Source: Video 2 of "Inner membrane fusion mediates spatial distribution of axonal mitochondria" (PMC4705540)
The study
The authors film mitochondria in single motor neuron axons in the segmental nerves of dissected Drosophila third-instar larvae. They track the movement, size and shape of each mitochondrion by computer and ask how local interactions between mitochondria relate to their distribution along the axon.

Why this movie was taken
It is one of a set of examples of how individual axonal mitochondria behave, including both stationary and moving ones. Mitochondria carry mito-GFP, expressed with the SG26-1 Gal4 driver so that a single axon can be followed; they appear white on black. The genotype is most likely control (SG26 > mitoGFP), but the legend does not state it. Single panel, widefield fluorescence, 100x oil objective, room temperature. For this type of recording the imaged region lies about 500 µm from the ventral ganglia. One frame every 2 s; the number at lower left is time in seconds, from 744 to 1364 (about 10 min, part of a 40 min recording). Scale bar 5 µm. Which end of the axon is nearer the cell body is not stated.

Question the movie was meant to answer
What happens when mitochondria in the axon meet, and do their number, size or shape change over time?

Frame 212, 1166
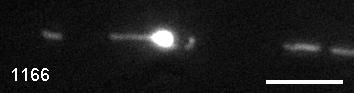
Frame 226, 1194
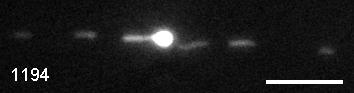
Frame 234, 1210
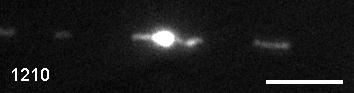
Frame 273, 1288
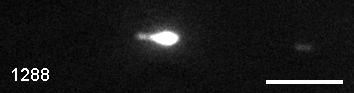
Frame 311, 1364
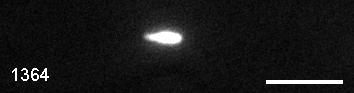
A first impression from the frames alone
Saturated matrix signal spreads into the docked stub while the stub's tip stays still: a late candidate for matrix fusion. Seen: between clock 1346 and 1364 the edge of the saturated signal moves outward into the stub by roughly 0.3-0.4 µm (by eye). The stub's outer tip and the body's far end hardly move. Earlier the process stayed dim beside a saturated partner for minutes. Inference: sliding overlap should shift the tip, whereas brightening in place is expected if mito-GFP enters a newly shared matrix. This may be a better fusion moment than the docking near 864 or the compaction near 936, which the notes favoured. Alternatives are a hidden organelle sliding in, a tapered body extending over the stub, or a small focus change. No traveller is seen arriving in these last frames.

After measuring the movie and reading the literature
Late bright neck does not establish mitochondrial merging
In the last three frames of one fly-axon movie, the point where a dim mitochondrial process joins a large overexposed mitochondrion brightens, mostly at the join and only slightly along the process, which looks more like a local shape change or a hidden organelle than the two sharing their contents, though merging cannot be excluded.

A thin, dim mitochondrion docks on a large stationary one in a fly motor axon. The first reader proposed that matrix GFP spreads into the docked stub in the last frames, marking fusion. The deciding tests, unclipped intensities and frames after 1364 s, cannot be run on this file. The cause is therefore untested.

What is seen is one event in one movie. In frames 309-311 the near-saturated edge moves outward by 0.17 µm on average, 0.23 µm at most, while the tip and far end stay still. This is smaller and later than the reader's estimate, although neck light is already raised in frames 305 and 308. Steady sharpness and position argue against focus or drift. No traveller is visible outside the complex in 305-311, by a measure that detects the small one of 275-281.

The light is added mainly at the neck, 3.5-4.9 SD above frames 297-308. The stub proper is within noise against those frames, but it rises slightly, 11-13% on its axis, against 303-308 alone. A compact blob at the neck fits best, with more free parameters, and leaves a little stub brightening unexplained. Rapid even filling, expected for free matrix GFP (recalled), is not what the picture shows, but slow or partial entry is not excluded.

I infer a local change of shape or a hidden organelle. The support is limited. When a small mitochondrion passed behind the glare in frames 269-272, the edge also moved, but in two of four windows the far edge moved with it. Of 9 outward-shift episodes in this movie, 8 have a bright object nearby and only the last has none, which speaks against a traveller at the end. An earlier compact state was followed by a dim process extending again, but a traveller had just arrived, so it may not be the same process.

The source paper shows this movie in Fig. S2B, labels one daughter at 1288 s, and cites a 0.12 µm² gain and reshaping. Its criteria are size, trajectory and visual cues. It claims no matrix-mixing time here; photobleaching was done in other recordings. What is left as new is the small edge step alone.

Other movies cannot test fusion. Edge shifts with the other end still occur in 1 of 288 windows in S3 and S5 and 26 of 744 in S4, at a different level, so jitter remains a rival.

Verdict: a small, probably real change beside clipped pixels; spread into the stub is not established. Low interest.

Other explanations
1. Matrix fusion at 1360-1364 s, GFP entering the stub: about 10%. FOR: still tip, edge moving outward, slight stub brightening against 303-308. AGAINST: brightening is strongest at the neck; free matrix GFP should fill a stub under 1 µm within a frame (recalled diffusion behaviour, not checked here). PMC10215794 describes GFP transfer through a tubule within seconds, which does not exclude a few frames.
2. Earlier fusion, or a continuous process, with later reshaping: compatible with the best explanation. The paper labels one daughter at 1288 s. A thin tubule can look dim at equal GFP concentration (inference), so dimness does not prove separation.
3. Sliding or retraction into the body: seen over frames 281-302 (tip 135.7 to 141.8); it does not explain the last step, with the tip still. About 10%.
4. Noise, edge jitter, focus or compression: about 20%. AGAINST: steady far edge, sharpness and vertical centre (37.0-37.8); neck excess 3.5-4.9 SD. FOR: three frames at the end of the file; single reference frames reach +933; S4 shows many edge shifts.

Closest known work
Nearest: PMC4705540 (source, opened): the same event, called fusion with reshaping, one daughter at 1288 s. What is left as new: only an unexplained 0.17-0.23 µm edge step in three frames. PMC3359327 (opened, passages): fusion and fission patterns in HeLa and MEF cells, mixing checked with photoactivated GFP; differs in cell type and readout. PMC7478960 (opened, passages): thin tubules extend and retract rapidly from mitochondria, 80-350 nm wide; similar shape, different cells. PMC10215794 (opened, passages): review of such extensions, matrix GFP transfer within seconds. PMC8216566 (opened, passages): model of exchange between moving and stationary axonal mitochondria; no imaging of this step.

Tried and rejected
Stub GFP by subtracting the mirrored halo of the other end was unstable, sometimes negative, and its last values fell (1403, 878, 696 after 2300-4300). That fall goes against added stub GFP, but the window moves with the edge, so I give it no weight. Total-intensity conservation fails because the body is clipped. Dimness as proof of a separate matrix was rejected: thickness also sets brightness.
Earlier compact state, frames 104-112: by one measure as compact as the end (levels 220 to 100: 4.8 px against 5.4), by another less so (220 to 40: 9.4 against 7.7). A dim process then extended (tip 141.1 to 111.3). I first took this as the same process re-emerging, but a traveller reached the body from the left at about frame 124 and another left on the right from about 131, so identity is not established and reversibility is only suggested.
Edge shifts of at least 1.8 px fall into 9 episodes; 8 have a bright object nearby and 1 (frame 309) has none. Before about frame 230 the left-hand flag can be the process itself, so the 8 are not all proven travellers. The first script failed on an import.

